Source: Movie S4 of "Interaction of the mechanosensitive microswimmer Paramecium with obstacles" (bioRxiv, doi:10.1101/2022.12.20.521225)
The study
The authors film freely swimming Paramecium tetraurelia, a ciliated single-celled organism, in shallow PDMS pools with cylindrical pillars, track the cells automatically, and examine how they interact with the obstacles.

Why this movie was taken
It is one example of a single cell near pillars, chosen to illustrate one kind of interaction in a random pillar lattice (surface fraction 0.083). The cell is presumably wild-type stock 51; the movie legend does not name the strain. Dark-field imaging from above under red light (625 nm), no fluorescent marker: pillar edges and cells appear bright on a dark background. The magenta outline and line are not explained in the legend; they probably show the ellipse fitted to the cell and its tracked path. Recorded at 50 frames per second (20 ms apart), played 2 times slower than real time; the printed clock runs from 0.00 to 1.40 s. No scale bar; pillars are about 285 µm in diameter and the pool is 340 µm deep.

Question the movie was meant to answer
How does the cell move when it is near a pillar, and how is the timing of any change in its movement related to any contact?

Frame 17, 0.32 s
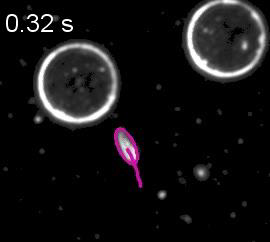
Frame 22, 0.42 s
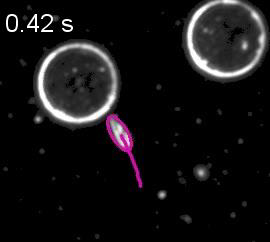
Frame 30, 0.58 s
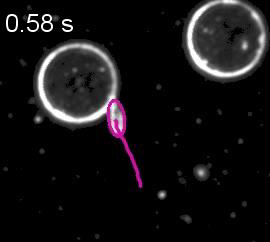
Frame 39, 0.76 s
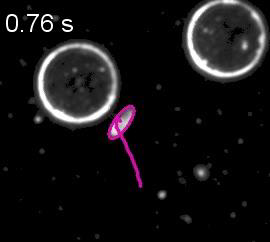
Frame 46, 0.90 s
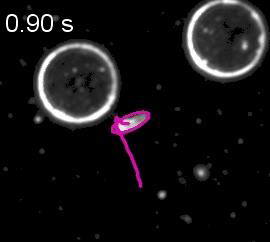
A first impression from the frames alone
Thrust along the wall fades before the turn, so the ciliary response may begin earlier than the 0.16 s delay implies. Seen in frames: my rough readings put the body centre at about 350 µm/s just after contact (0.48-0.52 s), about 200 µm/s at 0.52-0.60 s and about 40 µm/s at 0.60-0.64 s. The anterior tip slides more slowly too. Over the same time the body rotates closer to the wall tangent. Inference: with unchanged thrust, better alignment should let the cell slide faster, unless wall friction rises. Progressive stalling therefore suggests that propulsion was already weakening, possibly through graded depolarization and a little ciliary calcium, before the anterior swung away. The touch-to-response latency could then be nearer 0.05-0.12 s. Contact time is also uncertain, because at 0.44 s the tip is already within about one ciliary length of the wall. The notes treat the slowing as mostly steric and record the stall without this argument.

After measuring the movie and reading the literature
Paramecium slows on a pillar before backing away
In the one filmed delayed reaction, the Paramecium kept slowing while it turned along the pillar, when the one filmed passive slider sped up, so its drive was probably failing about 0.05 to 0.1 second before it was seen to move backward.

First, what is missing. There is one delayed reaction (1 of 1), one passive slide as control, and no record of cilia, flow or voltage. Speed traces of Pawn cells, which cannot reverse, would be the right control and are not shown. The cause is therefore untested.

A Paramecium that meets a pillar either slides past or reverses and leaves. Movie S4 is the authors' example of a reversal delayed by 0.16 s. The first reader saw the cell stall on the pillar before turning and argued that its cilia were already responding.

The stall is real. The outline enters the contact zone at 0.46 s. Speed falls from 352 µm/s at 0.48 s to 214 at 0.56 s and 46 at 0.62 s, while the body turns from 14° to 45° away from head-on. Motion reverses at 0.63 s. My unsmoothed track gives a first dip at 0.48 s and a first backward frame at 0.64 s, reproducing the published delay.

A cell that keeps pushing should gain speed as it aligns. The passive slider does. At 35-45° the two differ: at 40° the S4 cell moves at 0.31 of its free speed (0.23-0.39) and the slider at 0.75 (0.69-0.80); without smoothing they separate only from 40°. Below 25° the order is reversed, so the early slowing is not evidence of a response. A simple drag model dates the thrust loss to about 0.54 s, but gives impossible values just after impact, so I rely on the direct comparison: drive was probably failing by 0.56-0.58 s, 0.10-0.12 s after touch and 0.05-0.07 s before reversal. Friction that grows with time could imitate this.

The reader's core inference is thus supported in this event, at about 65%; graded calcium entry is not shown. It need not be special either. The spontaneous reaction in S1 slows over the same last 0.1 s, and the authors report this in Fig. S3B. They define the delay as ending at backward motion, so it contains the stopping phase.

What is left as new is small: a known stopping phase seen on a wall, and a caution about reading the delay histogram as time to response. Whether instantaneous reactions are scored too short is less secure: in S3 it depends on the smoothing. Re-dating speed loss in the 1790 recorded events, with Pawn cells as control, would decide both.

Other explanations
1) Steric slowing at constant thrust: explains the first drop at 0.44-0.48 s (it happens in S2 too), but the frictionless model has axial speed rising from 0.18 to 0.76 of free speed between 15° and 45°, opposite to the data. For the late stall about 7%.
2) Friction, adhesion or a tip catch that grows with time: constant friction of 0.3 or more sticks at once in simulation; constant 0.1-0.2 leaves a decline, though in a model that fails at shallow angles. Growing friction is not excluded. About 18%.
3) Cilia mechanically stalled by the wall (PMC6284593, P. caudatum): S2 slides at full speed, but it is one cell. About 6%.
4) Outline truncation or pitch: too small. About 4%.
An early active turn would inflate thrust inferred from rotation and so hide a decline (inference).

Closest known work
Nearest: the source preprint 10.1101/2022.12.20.521225 (opened) and its published version PMC10206458 (opened at passages, same tau definition; its supplement not available here). Same: the 100 ms deceleration of a spontaneous reaction and the speed recovery of a passive slide. Left as new: the same fading shown on the wall in one delayed reaction, and its consequence for reading tau.
PMC9946239 (opened at passages): model in which current rises as the cell pushes into an object; cilia revert at a few mV. Mechanism expected, no pillar latency in the passages read.
PMC8208649 (opened at passages): review; small depolarization reorients only some cilia. Same physiology, not this measurement.
PMC6284593 (opened at passages): P. caudatum slides on glass more slowly than in bulk, cilia at the wall giving little thrust. Source of rival 3; no avoiding reaction in the passages read.

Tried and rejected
Filled-mask tracking (contaminated by trail and by a loop drawn in S2) and free-axis ellipse fit (lost the cell in turns), replaced by a check. Simulation with friction 0.3-1.0 sticks at once. A biological slowing before contact in S3 was dropped: speed against distance resembles the passive approach in S2. My first version dated thrust loss at 0.06-0.08 s after touch from the drag model alone; weakened because that model gives unphysical early values, and the model-free comparison separates only from about 0.56-0.58 s.

